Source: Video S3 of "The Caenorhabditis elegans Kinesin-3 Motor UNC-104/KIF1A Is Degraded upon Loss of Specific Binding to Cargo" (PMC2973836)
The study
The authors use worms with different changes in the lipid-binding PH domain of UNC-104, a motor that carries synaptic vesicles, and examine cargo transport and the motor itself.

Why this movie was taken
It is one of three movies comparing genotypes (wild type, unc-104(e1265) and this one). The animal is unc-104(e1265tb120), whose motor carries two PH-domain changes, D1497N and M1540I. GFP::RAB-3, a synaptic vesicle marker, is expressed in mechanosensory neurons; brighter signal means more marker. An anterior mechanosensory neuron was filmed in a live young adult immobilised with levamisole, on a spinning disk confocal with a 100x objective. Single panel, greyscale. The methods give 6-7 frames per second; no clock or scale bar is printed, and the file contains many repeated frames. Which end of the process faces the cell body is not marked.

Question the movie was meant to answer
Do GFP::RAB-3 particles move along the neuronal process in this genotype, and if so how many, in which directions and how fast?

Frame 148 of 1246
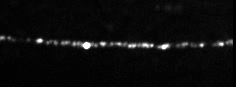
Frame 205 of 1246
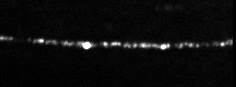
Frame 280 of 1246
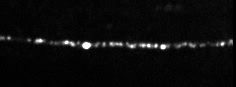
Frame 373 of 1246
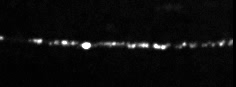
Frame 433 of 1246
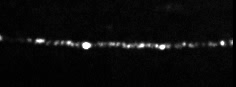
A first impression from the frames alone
The two travel senses differ two- to threefold in speed. Frames and notes: six or seven runs toward the dim gap move mostly at 0.7-1 width of the largest body per second, while four runs toward the far end move at about 2-3 widths per second, with no overlap. Known: UNC-104 and dynein usually drive opposite senses on the uniformly oriented microtubules of these axons, and the PH domain helps UNC-104 hold cargo and work processively. Inference: if the slow sense is outward, the altered PH domain may still allow runs but slow them, through fewer engaged motors or dynein drag. If the fast sense is outward, the double mutant would have near-normal UNC-104 speed and the defect would lie in run frequency. The two readings imply different rescue mechanisms.

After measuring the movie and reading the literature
Worm nerve cargo moves faster one way
In one worm with a doubly altered cargo motor, the clearest vesicle runs one way along a nerve were about three times faster than those the other way, though slower movement also occurred in the fast direction, and the paper already plots faster transport toward the cell body in every genotype, including normal worms.

The tests that would settle this cannot be run here: the cell body is unmarked, there is one animal per genotype, and no motor was perturbed. "No overlap" also came out against the reader.

Vesicles travel both ways, and the clearest runs differ in speed. On a kymograph, 9 of 9 tracked leftward runs, toward the dim gap, move at 0.16-0.38 pixels per file frame (median 0.29). Of 10 tracked rightward movements, 8 run at 0.63-1.58 (median 0.845) and 2 are slow, 0.24 and 0.19. The ratio is about 2.9. Merging segments that probably belong to one vesicle leaves 7 and 6 runs: p=0.003, or 0.049 with the two slow ones. These runs were chosen by hand.

Blind detection is less tidy. It finds 6 fast rightward and 1 fast leftward piece, with none in scrambled data, but also 27 slow rightward pieces against a null of 11. Fast pieces are thus 6 of 37 rightward detections, and the blind medians are only 0.36 and 0.30. The slow pieces may be runs or jitter of crowded bodies. What survives is narrower: fast runs are nearly confined to one sense, and long slow runs mostly go the other way (30 left, 8 right with longer lines). Injected bright fast runs are recovered about equally both ways; faint ones are not recovered either way. Drift is below a pixel.

The split repeats in 0 of 2 other movies. Wild type has medians of 0.35 and 0.41, overlapping, p=0.06; unc-104(e1265) has too few runs.

The paper pools 13-15 animals. Figure 4F gives 1.28 micrometres per second outward and 1.82 toward the cell body here, and 1.30 and 1.81 in wild type; only unc-104(e1265) is slower outward, 0.70. So faster return transport is normal, and the reader's refutation, the same asymmetry in wild type, is met in direction by that figure though not clearly by the wild-type movie. What remains reduced is flux: 4.0 against 7.1. The paper says suppressor motors that bind cargo carry it efficiently.

By inference, the slow sense is outward: with an assumed pixel size it runs near 1.0 micrometre per second and the fast one near 3.0. The fast value exceeds the published mean, probably because conspicuous runs were measured. Similar return speeds are known for dense-core vesicles, with a wild-type maximum of 4.81; motor axons average 1.4 outward and 1.7 back.

Verdict: a directional speed difference is present but overlapping, its direction is already plotted, and slowing of outward runs by the mutant is not supported. A genotype-specific threefold gap is unlikely (about 4%).

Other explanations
1. Polarity reversed, fast = UNC-104 (about 10%). For: no cell body is marked. Against: Fig 4F has retrograde faster in all genotypes. 2. The altered PH domain slows the outward sense in tb120 (about 4%). For: the slow sense here (0.29) is a little below wild-type runs (0.35, 0.41), magnification assumed equal. Against: published tb120 anterograde velocity 1.28 vs 1.30 in wild type, not significantly different; only e1265 (0.70) is slow. 3. Selection: conspicuous runs were chosen and slow rightward movement set aside. This very likely enlarges the ratio: blind medians are 0.36 vs 0.30. It does not create the fast rightward pieces (6 and 4, null 0). 4. Slow rightward detections are jitter of crowded bodies, not runs: possible, since at 36 px and the strict threshold 0 rightward vs 16 leftward slow pieces remain; not settled. 5. Sliding, splices or repeated frames (<2%): stationary bodies stay put. 6. Two cargo classes: ridge brightness overlaps (about 15-35 left, 8-31 right); unresolved.

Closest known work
PMC2973836 (source, opened): nearest; same cargo, neuron type and genotype, retrograde faster by 1.42-fold in this genotype and 1.39-fold in wild type. What is left as new is only the larger ratio among selected runs in one animal, which the blind counts do not uphold. PMC3554613 (opened at passages): dense-core vesicles in C. elegans axon commissures, DB 1.4 vs 1.7, DA3 1.07 vs 1.45 um/s (anterograde vs retrograde); same direction, other cargo and neurons. PMC11423817 (opened at passages): dense-core vesicles in ALA; maximum retrograde velocity 4.81 um/s in wild type, mean 2.38 in klc-1; shows 3 um/s is within known range for another cargo. PMC4199485 (opened at passages): GFP-RAB-3 in PLM, sam-4 changes run length and flux, not velocity; no ratio read. PMC9005198 (opened at passages): same M1540I suppressor, no velocity found. PMC11081264, PMC7873188 (opened at passages): no comparable ratio found.

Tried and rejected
'No overlap': rejected, 2 of 10 tracked rightward runs are slow and blind counts show 27 slow rightward pieces against a null of 11. Each segment as an independent vesicle: rejected; merged counts 7 and 6. An earlier idea of linking R6 to R8: dropped, since R7 is already at x=96 when R6 is near x=30. Detector direction bias: not seen by injection for bright runs; faint runs untestable. Drift and splices: rejected. Sheared-line variance: left excess at 0.2-0.5, weak right excess up to 1.09 above 0.9 px/frame, too blunt. Recovering polarity from Fig 4E by eye: no convincing match. Wild-type two-class split: not found. Cannot be run: polarity, dynein background, more animals.

